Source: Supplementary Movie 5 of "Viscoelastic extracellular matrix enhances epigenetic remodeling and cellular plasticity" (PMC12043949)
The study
The authors grow primary fibroblasts from adult mouse ears on alginate gels carrying RGD adhesion peptides. The gels differ in stiffness (2, 10 or 20 kPa) and in how they relax under a constant deformation: elastic (little relaxation), slow relaxing (stress halves in about 1000 s) or fast relaxing (about 200 s). They ask how these properties affect the nucleus, chromatin and cell reprogramming.

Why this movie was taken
It belongs to a set of live recordings of the nuclear lamina on 2 kPa gels, two movies per gel type. This is the first of the two on the slow-relaxing gel. The fibroblasts express GFP-tagged wild-type lamin A (green), delivered by a retroviral vector, which labels the nuclear lamina. Single panel, time-lapse fluorescence microscopy; the text does not say whether frames are single optical sections or projections. 7 frames, with the printed clock running from 0 to 30 min. Scale bar 5 µm.

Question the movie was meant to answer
How do the shape and lamin A pattern of the nucleus behave over time in a fibroblast on a soft, slow-relaxing gel?

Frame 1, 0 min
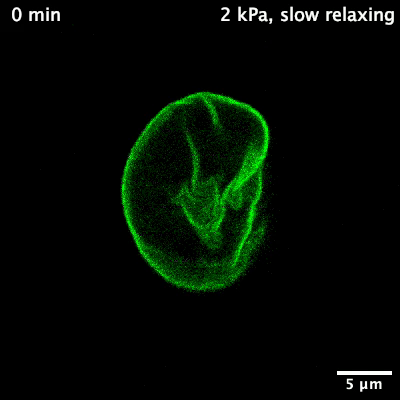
The nuclear lamina is a meshwork of intermediate filaments under the inner nuclear membrane. Its A-type lamins help set how stiff the nucleus is and tether chromatin at the periphery, and LINC complexes couple it to the cytoskeleton. A fibroblast pulls on its matrix through integrins bound to RGD, and actomyosin tension passes inward to stretch and flatten the nucleus. In other work, soft substrates lower that tension and leave more nuclei with a slack, wrinkled envelope; in human myoblasts, wrinkled nuclei were about twice as common on 2 kPa as on 38 kPa (PMC11033523). Here the gel is soft but also yields over about 1000 s, within the 30 min recording, so the movie can test whether the lamina holds a steady form or keeps remodelling.

At the start, this nucleus is an ovoid about 13.5 by 18.5 µm with a deeply folded envelope. GFP-lamin A forms a continuous rim with little nucleoplasmic signal, so most of it is assembled at the lamina. Lamin-lined creases run inward from one end, a broad fold slants about 4 µm inward from one flank, and a creased central patch is probably infolded envelope, or upper or lower surface caught in the focal plane. This suggests more envelope than the nucleus needs to enclose its volume, consistent with low tension, although overexpressed lamin A can itself promote envelope growth and invagination (PMC9243388).

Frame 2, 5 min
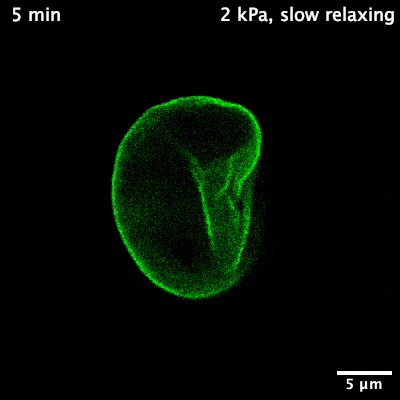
The lamina is refolding with little change in the size of the nucleus. The outline is about 13.5 by 19 µm and the GFP-lamin A rim is unbroken, but within five minutes the flank fold has partly opened: the strong band that slanted about 4 µm inward now hugs the flank, reaching about 2 µm, with short, finer creases beside it. The two creases at one end have gone from view, and the jagged central patch has given way to a long, straight crease along the long axis. Between that crease and the folded flank lies a wedge of GFP-lamin A about four times stronger than the rest of the interior, probably upper or lower envelope seen face-on.

The slack envelope therefore seems to be redistributed rather than pulled taut. In other cells, assembled GFP-lamin A exchanges with a half-time of over two hours (PMC539277), so the existing meshwork is probably bending as a sheet rather than disassembling and rebuilding. Shifting actomyosin or microtubule forces, passed through LINC complexes, could drive this; the nucleus also moves about 1 µm away from the folded flank. A tilt of the nucleus or a change in focal height could explain part of the new pattern, particularly the lost creases.

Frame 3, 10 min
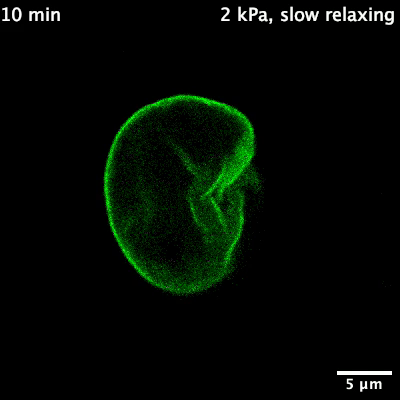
The flank fold closes in again, drawing the envelope's slack toward it while the opposite side stays smooth. The broad band of strong GFP-lamin A that slanted inward at 0 min is restored, its tip moving from about 2 to about 4 µm inside the nucleus. The long crease has lost its straight course and appears as fainter, angled segments near that point, and the wedge of face-on lamina has narrowed, as if the sheet has buckled around the fold tip. The band is probably lamina doubled over or seen obliquely rather than newly assembled lamin A.

The outline remains about 14 by 18.5 µm and the opposite rim is evenly curved, so the deformation is local, not a general collapse or stretching. The nucleus shifts another 0.7 µm or so away from the folded flank. A local push from the cytoskeleton on that side could deepen the fold, but the nucleus drifted the same way in the previous interval while the fold opened, so drift and folding need not share one cause. No cytoskeleton is labelled, and a small tilt could also reveal more of the fold.

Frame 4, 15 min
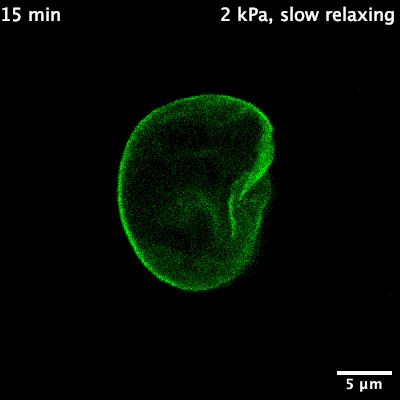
The flank fold partly opens for a second time, and the envelope's slack is being rearranged again. The band of GFP-lamin A narrows and swings closer to the flank, its tip now about 3 µm inside. The lobe beside it bulges outward, so the outer notch is shallower. The inner crease segments give way to one short, curved crease beside the fold tip, plus a faint arc deeper in. Repeated opening and closing suggests reversible bending of a persistent lamina rather than a fixed defect.

The nucleus also reverses direction, moving about 1.5 µm toward the folded flank and becoming about 0.5 µm wider, with little change in length. Fold opening with reversed drift could mean a relaxing push or a new pull on that side, but the fold also opened at 5 min while the nucleus moved the other way, so the two are not tightly coupled. The more diffuse signal inside and the softer rim at the upper end and along the lower part of the folded flank suggest a more oblique view of the lamina, so tilt or refocusing probably contributes.

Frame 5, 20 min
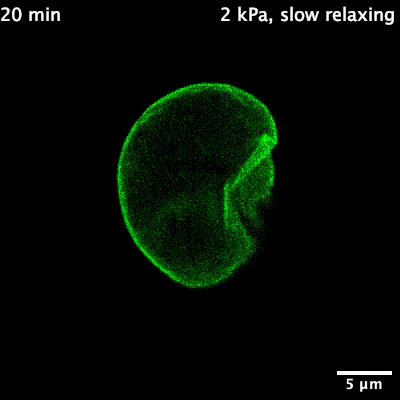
The flank fold closes in again, and the slack envelope becomes organised around one angular hinge. The broad GFP-lamin A band and the inner crease, which were offset at 15 min, now meet at a sharp corner about 4 to 4.5 µm inside the flank, and the crease continues into the rim of the lower lobe. A real notch reopens between that lobe and a dimmer flap of lamina, which is probably envelope above or below the focal plane overhanging the indentation. After the partial openings at 5 and 15 min, this supports a fold that fluctuates at a preferred site, where the sheet may bend more easily.

The far flank stays smooth and nearly still, while the nucleus shifts about 0.8 µm along its long axis toward the upper end and becomes about 0.5 µm longer. Refolding without drift away from the flank further weakens the idea that one push drives both. These reversals within 5 min are faster than the gel's relaxation, so cytoskeletal forces probably drive them, though tilt could contribute.

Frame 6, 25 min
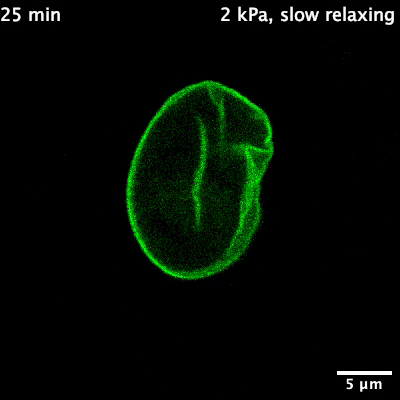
The nucleus largely unfolds its deep flank indentation and becomes narrower, while the slack reappears as long creases elsewhere in the envelope. The angular hinge of GFP-lamin A is gone. In its place a narrow strip of doubled or obliquely seen lamina hugs the flank, reaching only about 2 µm inward, although one sharp pleat at its upper end still runs about 3 µm in from a pointed corner. A wavy crease about 10 µm long now runs along the long axis, recalling the one at 5 min, and a second descends from the upper end, where the rim comes to a blunt point. The flank remains prone to folding, but the 20 min hinge was transient rather than a fixed weak point.

The far flank moves inward by nearly 1 µm, the width falls from about 14 to 13 µm, and the area enclosed by the rim drops by about 12%, the largest step so far. Sideways compression could buckle slack envelope into creases parallel to the long axis, probably through changing cytoskeletal forces. However, the sharper rim and simultaneous change in creases also fit a different focal plane or tilt, so the narrowing need not mean lost volume.

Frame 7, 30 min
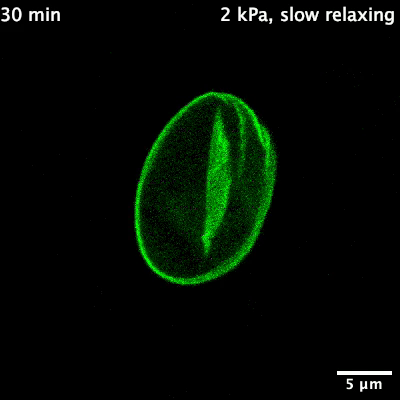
The flank indentation has now almost completely unfolded and the nucleus has narrowed further, while the envelope's slack appears to be concentrated in one lengthwise fold. The notch and pleat are gone, leaving a smooth oval with only a small overlapping flap of GFP-lamin A on the upper flank. The thin axial crease has become a sheet-like patch about 13 µm long and 2 µm wide, probably the floor or wall of a groove in the upper or lower surface. It is roughly twice as strong as the face-on sheets seen earlier, which suggests doubled or obliquely viewed lamina rather than newly assembled lamin A. The second crease persists beside it. This weakens the idea that the flank is a lasting fold site.

The nucleus shifts by about 1 µm and measures roughly 12 by 18 µm. Its outlined area is now about 17% below that at 20 min, so it has smoothed its contour without spreading taut. Rolling about its long axis or a focal change could hide the flank fold, widen the crease and narrow the section together, so a loss of volume cannot be inferred. Across 30 min, this nucleus keeps a continuous lamina while its folds keep rearranging and its visible section first widens, then narrows; one cell cannot show that slow gel relaxation causes this.

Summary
The lamin A meshwork supports the nuclear envelope while cytoskeletal forces, opposed by the nucleus's own stiffness and volume, shape it. In this fibroblast, the GFP-lamin A shell stayed continuous, but its slack was repeatedly refolded. At 0 min, it had creases at one end, a fold about 4 µm deep in one flank and a jagged central patch. By 5 min the flank fold had partly opened and the patch had given way to a long crease bordering a face-on wedge of lamina; by 10 min the fold was about 4 µm deep again. It partly opened at 15 min, became an angular hinge at 20 min and was mostly shallow by 25 min, when long creases appeared. At 30 min, the flank was nearly smooth and a lengthwise patch, probably a groove surface, dominated. The outline widened from about 13.5 to 14 µm by 20 min, then narrowed to about 12 µm, with length always 18–19 µm. The lamina probably bent rather than being rebuilt, perhaps driven by unseen actomyosin or microtubule forces. Tilt or focal drift probably contributed to the changing pattern.

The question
The movie answers the question partly. The nucleus stays ovoid, without rounding, spreading or collapse, while its folds and local contour change every 5 min. Its visible area is fairly steady to 20 min, then falls by about 17% as the contour smooths. Most lamin A remains in a continuous rim, with added signal where the envelope folds or is seen obliquely. The clearest comparison is the flank indentation at 10 and 20 min, its partial openings at 5 and 15 min, and the smooth outline with a central patch at 30 min. In the companion recordings on elastic and fast-relaxing gels, nuclei also change, but their outlined areas mostly vary less and several folds stay in place for most or all of the recording. The second slow-relaxing recording also shows contour changes, but one of its nuclei fades and shrinks as it apparently leaves focus. A wrinkled lamina is consistent with low tension on a soft gel, although nuclei in rounded or partly spread cells also store excess lamina in folds (PMC10308086). The movie does not measure tension or volume, separate refolding from tilt or focus, or show that slow relaxation is the cause.

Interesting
First, only one flank folds deeply, while the opposite flank stays smooth throughout. A centrosome, microtubules or an actin bundle might press on the folding side. The asymmetry is clear, but its cause is a guess; the nucleus drifts the same way whether the fold opens (0–5 min) or deepens (5–10 min), so a single push is not enough. Imaging actin, microtubules and the centrosome, then depolymerising each filament system, would test it.

Second, creases run from the same end at 0, 25 and 30 min but are not visible there from 5 to 20 min. The envelope might refold along softer or anchored lines, a kind of mechanical memory. My confidence is low, because the same folds could simply leave and re-enter focus. Fast z-stacks with chromatin landmarks would distinguish these.

Third, the lengthwise patch at 30 min is about two-thirds as bright as the peak of the rim and roughly twice as bright as the face-on sheets at 0, 5 and 20 min. It could be two apposed layers, an obliquely viewed wall or local lamin A enrichment. I am moderately sure it is lamina, but not which. Three-dimensional imaging with a membrane marker and lamin B1, plus photobleaching, could tell, and endogenous tagging would check for overexpression effects.

